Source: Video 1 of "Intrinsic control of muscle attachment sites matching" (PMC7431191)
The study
The authors delete regulatory DNA of the gene collier (col), which encodes a muscle identity transcription factor, in Drosophila. They examine the shape and attachment of one body wall muscle, DA3, in embryos and larvae, and measure larval crawling.

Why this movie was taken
It is the wild-type reference for a matching movie of a col mutant. A living embryo, mounted on its side, is filmed from stage 12 for about 4 h. Green is L-CRM-moeGFP, which marks the developing DA3 muscle; at earlier stages this reporter is also active in other muscle progenitors. Red is membrane RFP driven by stripe-Gal4, marking tendon cells along the borders between segments. Single panel, several neighbouring segments side by side. Anterior is probably left and dorsal up, but this is not stated. Confocal stack projections, taken every 130 to 150 s, position-corrected by hand; clock printed as h:min:s; no scale bar.

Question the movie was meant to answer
How do the shape of the DA3 muscle and its contacts with tendon cells change over time in a normal embryo?

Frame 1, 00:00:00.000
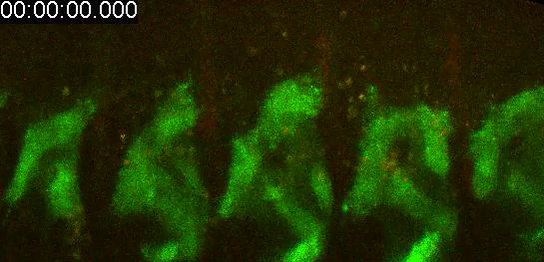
Each half segment of the *Drosophila* body wall builds about 30 muscles, each a single multinucleate fibre. A founder cell carries the muscle's identity through transcription factors such as Col, and fuses with neighbouring myoblasts that adopt its programme. The growing fibre extends toward tendon cells, epidermal cells specified by Stripe, and known work shows that integrin-based junctions then anchor it. The choice of attachment sites sets a muscle's orientation and thus the direction of its pull. Mature wild-type DA3 attaches ventrally at the anterior segment border and dorsally at the posterior one (PMC4954755). This embryo shows how it gets there.

At stage 12 the system is still immature. The L-CRM reporter, whose moesin-GFP probably binds cortical actin, labels several connected or overlapping bodies in each segment, many forming an arch with one limb running down toward the anterior border, if anterior is left. Col is first made in a cell cluster that also founds DA2, DO3, DO4, DO5, DT1 and LL1 (PMC4954755), so the arch probably combines nascent DA3 with such neighbours, and the bright ventral bodies are probably not DA3. Blunt ends and a few thin tips suggest that exploration has begun. Tendon-cell membrane RFP is only faint along the segment borders; low stripe-Gal4 output or focus below the epidermis could each explain this, and no stable muscle–tendon attachment can be identified.

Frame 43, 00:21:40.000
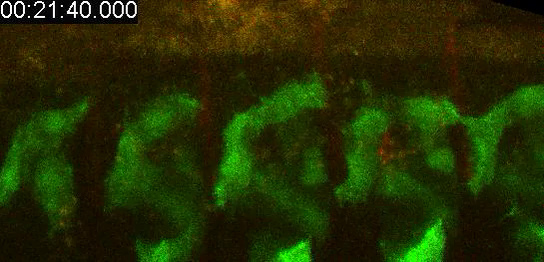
Nascent DA3 fibres are probably elongating and exploring the segment border. In the middle segment, two reporter-positive masses joined by a narrow neck become one continuous curved band within about 10 min, its dorsal end reaching the posterior border and its other end pointing down toward the anterior one. By about 21 min the band is thinning again at its bend. Myoblast fusion or extension of one cell over another could explain the joining; the cytoplasmic continuity cannot be judged here.

One segment further back, the dorsal posterior body sends a thin process across the border by about 11 min. The process weakens by 15 min and re-forms by 17 min, and by 21 min it is a thicker bridge meeting the next segment's muscle. The two cells probably probe the same tendon-cell territory, although a contact that comes and goes is not a mature junction. Meanwhile this segment's arch separates into three bodies, supporting the earlier view that it combined several cells. The oblique ventral limbs dim, perhaps as reporter declines in non-DA3 cells, or because they shift in depth. Tendon-cell RFP stays faint, without a consistent increase.

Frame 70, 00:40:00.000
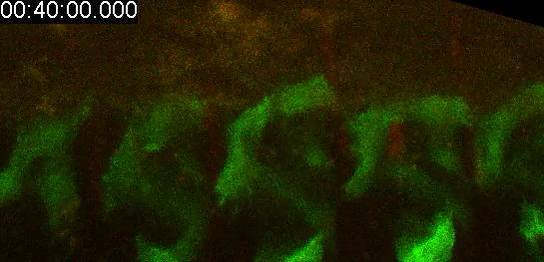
The DA3-region cells still appear to be revising their contacts, but most of the change coincides with a drift in depth. The bridge across the posterior border is strongest at about 24 min, thins from 26 min and is very faint by 32 min, leaving the dorsal body nearly blunt-ended at its own border. The bridge fades even relative to the two muscles it joined, which favours real withdrawal, and in other work Slit held on tendon-cell surfaces tells elongating muscles where to stop (PMC5087687). Over the same minutes, however, muscle GFP falls by about a third, border tendon-cell RFP nearly disappears and deeper tissue signal rises. A thin contact could therefore have slipped out of the imaged depth.

In that same segment, the anterior limb and dorsal body rejoin into one arch by 28 min. The middle segment's band does the opposite, narrowing to a neck by 26 min and nearly separating by 40 min. This weakens the fusion reading of that band; reversible contact or overlap between two cells fits better, with the same caution about depth.

The oblique limbs keep fading along with the dorsal signal. One compact RFP patch inside a segment may be an intrasegmental tendon cell.

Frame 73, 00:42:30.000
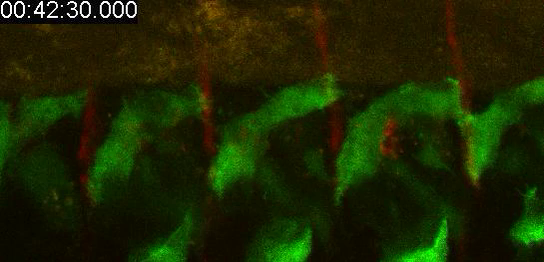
DA3-region cells now span their segments as continuous oblique bands. The dorsal posterior end of each reaches the tendon-cell row, and the opposite end tapers toward the anterior border. In the rearmost segment, the anterior limb lies along the tendon cells, its edge overlapping their RFP. Its short dorsal corner meets the muscle in front at the border, close to where the bridge had faded, so the two muscles probably stayed near each other throughout and the bridge's loss was at least partly one of depth. Fine projections at several dorsal ends suggest continued probing; overlap in a projection shows proximity, not a mature junction.

Tendon-cell RFP sharpens in every segment within 2.5 min while deep haze falls and the muscles brighten, too fast and too synchronous for new stripe-Gal4 output, so refocusing or changed settings probably explain it, and some apparent shape change too. The middle segment's two masses are joined again, so their near-separation may partly have reflected imaging depth; whether they have fused remains unresolved. The intrasegmental RFP patch persists, supporting a real cell or cell group.

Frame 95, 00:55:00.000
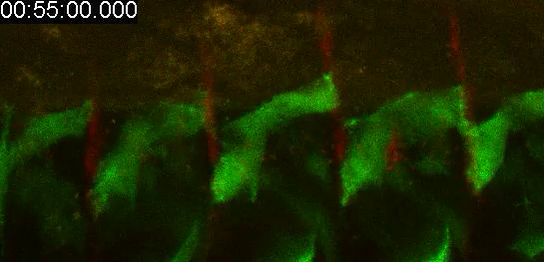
DA3-region cells are holding their dorsal posterior contacts while still reshaping their other ends. In the middle segment, the ragged dorsal end that overlapped the tendon-cell row flattens against it by about 45 min and stays there, one corner pointing up along the row. This would fit strengthening adhesion to tendon cells, although the frames cannot show integrin junctions. Where the rearmost muscle meets the one in front, contact persists at the border in every frame without either cell visibly advancing into the next segment, so it is steadier than the early bridge near the same place.

The anterior ends are less settled. The middle segment's lower end broadens and gains a second ventral point on its posterior side from about 47 min, while the muscle behind it shows a small new dorsal process at the anterior border by 55 min. The muscle ahead puts out a bright knob below its bend at about 50 min, which is gone by 55 min. Probing therefore probably continues beside established contacts. The middle band stays unbroken, favouring one cell over reversible overlap, but not proving fusion.

The rearmost ventral cell sends out changing, branched processes as its body fades from view, so its dimming does not mean it is inactive.

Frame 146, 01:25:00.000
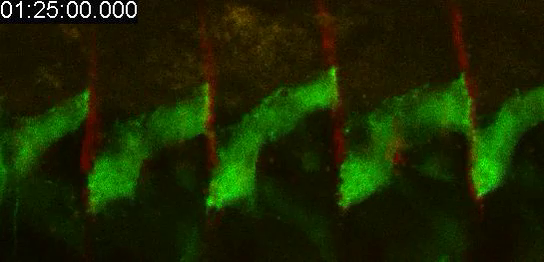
DA3-region cells are consolidating their ends at the segment borders, with the bend between them still being remodelled. Dorsal posterior ends now meet the tendon-cell row along straight, broad edges in several segments. In the segment ahead of the middle one, the dorsal end has overlapped tendon-cell RFP since the bands first spanned the segments. Its anterior end has changed from a ragged taper to a broader block against the opposite border. This probably reflects adhesion spreading along tendon cells, although mature junctions remain unproven. Tendon-cell RFP itself brightens modestly along the rows, unlike the sudden jump at 00:42, so tendon cells are probably accumulating stripe-driven product.

The middle muscle's second ventral point shrinks after about 01:00 to a low corner that still bears fine filaments, so it was probably a trial extension. At the bend, a bright-rimmed lobe pushes out of the lower edge at 01:05 and is gone by about 01:12, leaving the region wider and irregular. A brief lateral protrusion fits this best; an arriving myoblast that was absorbed would look similar, and fusion itself is not resolved. The next muscle back thins at its bend, with a gap opening beside the anterior border, so remodelling differs between segments. Ventral reporter-positive cells fade further, leaving the DA3 bands more distinct.

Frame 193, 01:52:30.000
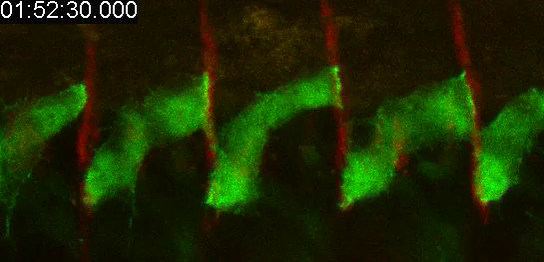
DA3 muscles now keep both ends at the tendon-cell rows while continuing to probe from their free edges. At several dorsal posterior ends, moesin-GFP forms a brighter rim along the tendon-cell RFP. This fits actin-rich, broadened adhesion, though the rim cannot prove integrin junctions. Border RFP strengthens gradually in every row, by about a fifth to a factor of two in half an hour, much more than the muscles brighten, so tendon cells themselves are probably maturing alongside DA3.

The middle muscle ruffles along the dorsal edge of its bend until about 01:45, then becomes a smoother, continuous arc. Its earlier irregularity was therefore at least partly protrusive, although myoblast addition remains possible. The muscle ahead loses a similar bright ruffle by 01:32, but a fine ventral process appears beneath its anterior block from about 01:30 and is longer at 01:52. This filament lies away from the tendon row, so it is probably exploratory, or a stretched remnant of contact with a ventral cell. The middle muscle's ventral corner sends out similar fine filaments.

The muscle behind the middle one stays broad and uneven, with a clear gap beside its anterior border. The intrasegmental RFP patch lengthens from about 01:40 into streaks across this muscle's bend, without an obvious new attachment there.

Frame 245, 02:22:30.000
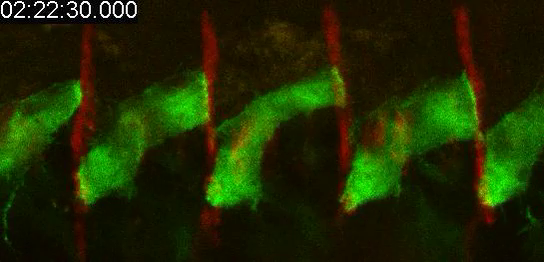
DA3 muscles keep their border attachments while tendon cells around and over them grow brighter. Dorsal posterior ends stay flat against the tendon rows with moesin-GFP rims intact, and the middle muscle's rim broadens by about 02:10 into a block of overlap across much of its row. At the anterior end of the muscle ahead, a spot of overlap with tendon-cell RFP lengthens into a strip along the row by about 02:07 and persists; overlap also grows at the anterior ends of the next two muscles. This fits contact spreading over more tendon surface. But border RFP is rising in every row, most clearly ventrally, so part of the new overlap may be old contact becoming visible.

The ventral filament of the muscle ahead shortens after about 02:05, lengthens again at 02:17 and is nearly gone by 02:22, so it did not establish an attachment. The middle muscle puts out a similar process from its posterior ventral corner at 02:12, and only a short point remains. Free corners thus still probe, but transiently.

RFP streaks strengthen gradually at the middle muscle's bend from about 01:52 and in the muscle behind. They brighten together with the border rows, which suggests maturing intrasegmental tendon cells crossing DA3 in projection, probably serving other muscles. Neither DA3 redirects an end there, so overlap with tendon cells alone does not visibly recruit DA3.

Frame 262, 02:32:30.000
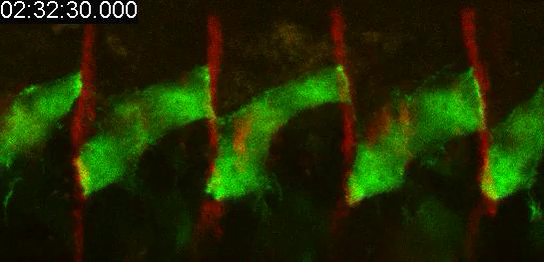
DA3 muscles are concentrating their ends on the tendon-cell rows while their free margins thin and keep moving. In the muscle ahead of the middle one, the anterior strip overlapping tendon-cell RFP becomes more compact and brighter from about 02:25, as the ventral corner dwindles to a thin, flickering point and the thick underside slopes more evenly into the bend. The rearmost muscle's anterior overlap also forms a longer strip by 02:32. Spreading adhesion combined with retraction of unattached cortex would explain this, although border RFP is still rising and accounts for some of the brightness; neither tension nor junctions are visible. Row spacing ahead of the middle segment has grown by about 5% since 02:05, so this muscle is also beginning to lengthen with its segment.

Probing has not stopped. The middle muscle's ventral corner extends and shortens fine processes, and by 02:32 they branch away from its anterior border, so the short point noted earlier was not the end of exploration there. The muscle behind raises brief dorsal filaments around 02:27, without a lasting new contact.

The intrasegmental RFP streaks over the middle muscle still strengthen a little, in step with the border rows, while those over the muscle behind hold steady. DA3 still does not redirect an end to them.

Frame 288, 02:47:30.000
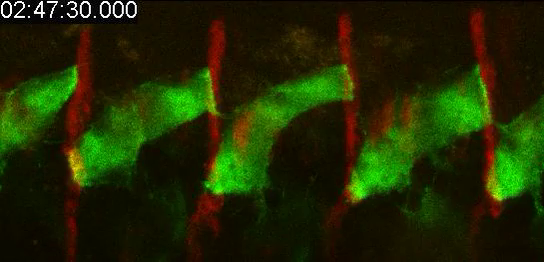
DA3 muscles are reinforcing their tendon contacts while free margins still spread and retract. In the muscle ahead of the middle one, the anterior overlap with tendon-cell RFP brightens from about 02:37 and widens into a block across most of the row. This fits a larger muscle–tendon interface, perhaps with interdigitating membranes, though rising RFP in all the rows contributes and the projection cannot exclude stacking in depth. The row bulges away from the muscle there rather than toward it, so nothing shows the muscle pulling. Row spacing grows by about 4% in that segment and less further back, with no end letting go.

That muscle's ventral posterior corner spreads again from about 02:40 as a thin, filament-edged sheet, so the earlier even slope was not a settled outline. The middle muscle's branched processes mostly withdraw, and its arc stays smooth. A bright thread along the middle muscle's dorsal margin, which has edged a thin sheet there since about 02:20, reaches the tendon row from 02:35 where the muscle ahead ends. Which muscle makes it cannot be told, and neither body follows.

Behind it, dorsal filaments flare at 02:42 and disappear, while a ventral cell beneath extends spiky processes. DA3 still ignores the intrasegmental tendon-cell RFP.

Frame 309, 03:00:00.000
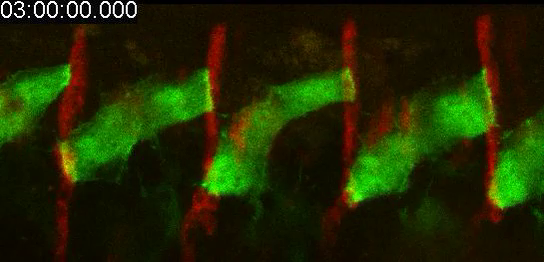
DA3 muscles keep both ends attached as their segments lengthen, so each becomes more clearly a strap between two tendon-cell rows. Row spacing grows by about 4% ahead of the middle segment and 1–2% in the two segments behind, and both ends stay on their rows. That fits firm anchorage, but muscle and epidermis may simply be moving together, and no force is measured. In the muscle ahead, the thick underside straightens, yet the thin ventral sheet remains below it, still edged by a fine bright rim at 03:00. Only the thick part of the muscle has been trimmed.

That muscle's anterior overlap with tendon-cell RFP persists as a block, with patches of RFP showing inside it from about 02:55. The middle muscle's dorsal posterior overlap also remains broad, having widened earlier, so contact at both ends appears held rather than newly formed. Border RFP is still rising in every row, which makes any overlap look stronger.

The thread between the middle muscle's dorsal margin and the row ahead thins to a faint remnant, so it was a transient contact. The middle muscle's ventral filaments still branch and extend away from its tendon row, so exploration has not ended.

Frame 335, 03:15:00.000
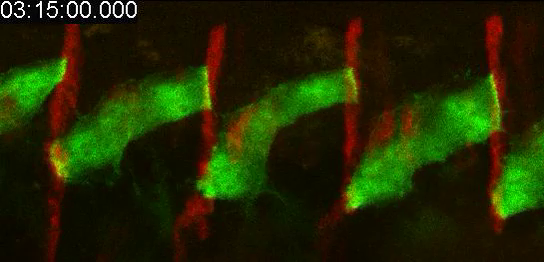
DA3 muscles lengthen with their segments while staying attached at both ends. The spacing between tendon-cell rows grows by 3–5% in all three complete segments, slightly more toward the front, and no muscle end lets go. The shared change points to tissue-wide elongation or flattening rather than growth of individual muscles.

The muscle behind the middle one is catching up with its neighbours. Its thin, dim bend fills into a more even band by about 03:10, as muscle content spreads through it, myoblasts join, or focus shifts. A sharp moesin-GFP rim persists at its dorsal posterior end.

In the muscle ahead, the anterior overlap is now a mottled strip with more tendon-cell RFP showing inside, so the earlier block probably owed something to stacking in depth. The row there bulges further away from DA3, perhaps displaced by the muscle end or pulled by unlabelled tissue. The thin, bright-edged sheet below this muscle narrows but is not lost.

The middle muscle's ventral corner still extends changing branched filaments, without gaining an attachment.

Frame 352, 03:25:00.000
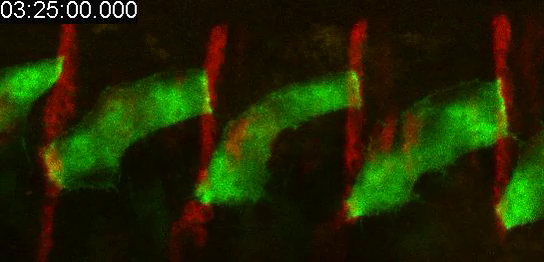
DA3 muscles keep stretching with their segments, and their free margins still put out thin membrane while both ends hold. The spacing between tendon-cell rows grows by a further few percent without any end letting go, supporting the tissue-wide elongation suggested earlier. Attachment probably now moves muscle ends and tendon cells as a unit, although shared tissue movement alone could produce this.

Probing changes place rather than stopping. The middle muscle's branched ventral filaments shorten by about 03:20 and are nearly gone by 03:25, another trial without attachment. In the muscle ahead, the thin ventral sheet that has persisted since about 02:42 breaks up along its edge around 03:17, then widens again by 03:25 with a sharp moesin-GFP rim. This looks like one long-lived veil that advances and thins, rather than a new protrusion. The muscle behind extends a brief ventral spike around 03:20, then shows a thin, actin-edged veil along its dorsal margin, reaching from the bend to its posterior end. This fits lamellar protrusion, or a flattened muscle edge coming into focus; no new tendon contact results.

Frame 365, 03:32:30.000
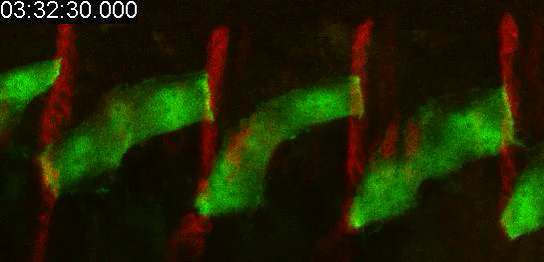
DA3 muscles keep their attachments while their free membrane thins but does not disappear. In the muscle ahead of the middle one, the ventral sheet narrows by about 03:27 to a faint margin with bright points along its edge, so the thick underside alone slopes evenly into the bend. The muscle behind loses its dorsal veil more gradually, ending with a ragged margin by 03:32, so the veil was another transient protrusion or a shift in focus. One fine process persists at that muscle's posterior ventral corner, reaching across the tendon row toward the rearmost muscle, but neither muscle's body follows.

Tendon rows move slightly further apart. Muscle ends also lie further ventrally from the visible dorsal tips of the rows, most clearly toward the rear, and muscle GFP has begun to fall. The tendon-cell patch below the middle muscle's anterior end moves ventrally with it, so DA3 is not sliding along those tendon cells. However, the distance to the row tips had shrunk before about 03:07 and now grows again. Rolling or tilting of the embryo explains that reversal more simply than steady stretching toward the ventral side.

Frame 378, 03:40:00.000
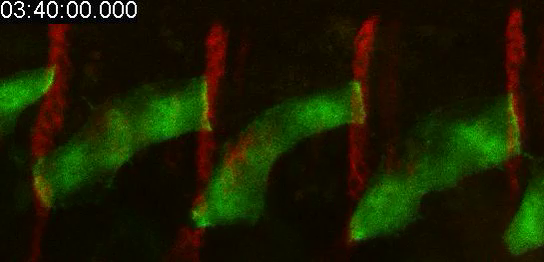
DA3 muscles keep both ends on their tendon-cell rows while the segments stretch a little further. Row spacing grows by 2–3% in all three segments, and muscle ends again shift ventrally from the rows' visible dorsal tips without detaching, which fits muscle and epidermis moving together as the embryo stretches and probably rolls.

The middle muscle's anterior tip stands out increasingly as a small moesin-GFP-rich knob reaching across the tendon row, with tendon-cell RFP mottled through it. The tip already overlapped the row by about 03:27, and it becomes conspicuous from 03:35 partly because the body around it dims. A growing contact is possible, but an established, actin-rich end that keeps its signal would look similar.

Free edges still probe weakly. The muscle ahead raises a fine dorsal filament at its bend from about 03:35 and keeps its thin ventral sheet, and the muscle behind keeps its process across the tendon row, but neither muscle's body follows.

The intrasegmental RFP streaks over the muscle behind fade within minutes, while the middle muscle's persist. Muscle GFP and border RFP fall in every segment, so changing depth or bleaching is likelier than loss of tendon cells. DA3's ends and bend hold regardless.

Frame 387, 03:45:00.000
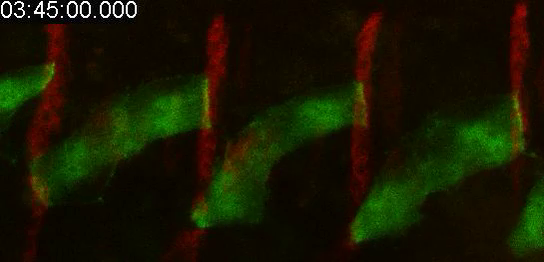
DA3 muscles keep both ends anchored while thin membrane still spans the free margin of one of them. In the muscle ahead of the middle one, the rim of the ventral sheet stands out again by 03:42. By 03:45 one thread runs down from the underside of the bend to a bright tip, and another links that tip back to the anterior corner. They probably outline the same very thin sheet seen there for about an hour, although separate filaments would look similar. They reach no labelled tendon cell, while the same muscle's dorsal filament disappears, so neither makes a new attachment.

The middle muscle's knob across its anterior tendon row persists, which supports a stable contact there. The process from the muscle behind also still crosses its row, without that muscle's body following.

Tendon-row spacing increases only slightly, and no end detaches. Muscle GFP drops by about a fifth in 5 min and RFP falls in all the border rows as well, so depth or bleaching is likelier than a change in either cell type.

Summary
Each DA3 muscle forms as fusing myoblasts adopt a founder's identity, then extends to tendon cells, which known work shows anchor it through integrin junctions. At stage 12 the L-CRM reporter marked arches probably combining nascent DA3 with other progenitors. Until about 00:40 these cells seemed to join, separate and cross borders reversibly, although focus drifted from 00:26 to 00:40 and exaggerated some of this. From 00:42 oblique bands spanned the segments, with dorsal posterior ends on tendon rows and anterior ends still changing. By 01:25 ends had broadened against the rows; bends then smoothed asynchronously and non-DA3 signal faded. From about 01:00 to 03:10 tendon-cell RFP rose severalfold in every row while muscle GFP rose far less, so the tendon cells were probably maturing too. Overlap at anterior ends grew over the same period, most clearly from 01:30 to 02:45, partly because the RFP became easier to see. From about 02:05 to 03:45 the rows moved apart, by about a third in the front complete segment and 15–20% in the next two, and DA3 lengthened without any end visibly detaching. Free margins kept extending filaments, and one thin sheet persisted for about an hour, without gaining a visible attachment. Normal DA3 shape therefore probably combines probing, selective stabilisation at borders and stretching with the tissue. Fusion, junctions and force were not resolved.

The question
DA3 changes from irregular, changeable masses into a curved, oblique strap between two tendon-cell rows. This matches its known ventral attachment at the anterior border and dorsal attachment at the posterior one (PMC4954755). Its dorsal posterior end generally settles first (00:42–00:55). The anterior end settles later: in the middle segment a second point shrinks to a corner after about 01:00, and in the segment ahead the end broadens until about 02:45. Both ends remain on their rows at 03:15 and 03:45. The movie answers the question clearly for overall shape and lasting proximity to tendon cells, but only partly for contacts. Early tendon-cell RFP is too faint to date first contact, the 00:00 reporter is not DA3-specific, and projected overlap cannot prove junctions. The role of col needs the mutant movie.

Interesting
1. A bridge between muscles of adjacent segments thickened until about 00:24 and nearly vanished by 00:32, but the two muscles were in contact again near the same place at 00:42. Early contacts may be tested and withdrawn, or this one may have left the imaged depth. I am unsure which. Labelling neighbouring DA3 cells differently in full-depth stacks, with and without tendon-cell Slit, would separate withdrawal from depth and test border control.

2. DA3 overlapped intrasegmental tendon-cell RFP for hours, yet no end visibly redirected there (02:32, 03:15). DA3 may discriminate between tendon cells, or may simply lie at another depth. Confidence is moderate for the behaviour, low for discrimination. Optical sections with integrin labelling, then ablation of border tendon cells, could separate these.

3. Free margins still probed more than two hours after the ends had settled. In lateral transverse muscles, integrin signalling suppresses filopodia at attaching tips (PMC6127725); here any suppression would have to be local to the ends. I am confident about the protrusions, not their function. Sparse membrane labelling in col mutants, plus local, timed disruption of actin, would show whether unwithdrawn points become branches.

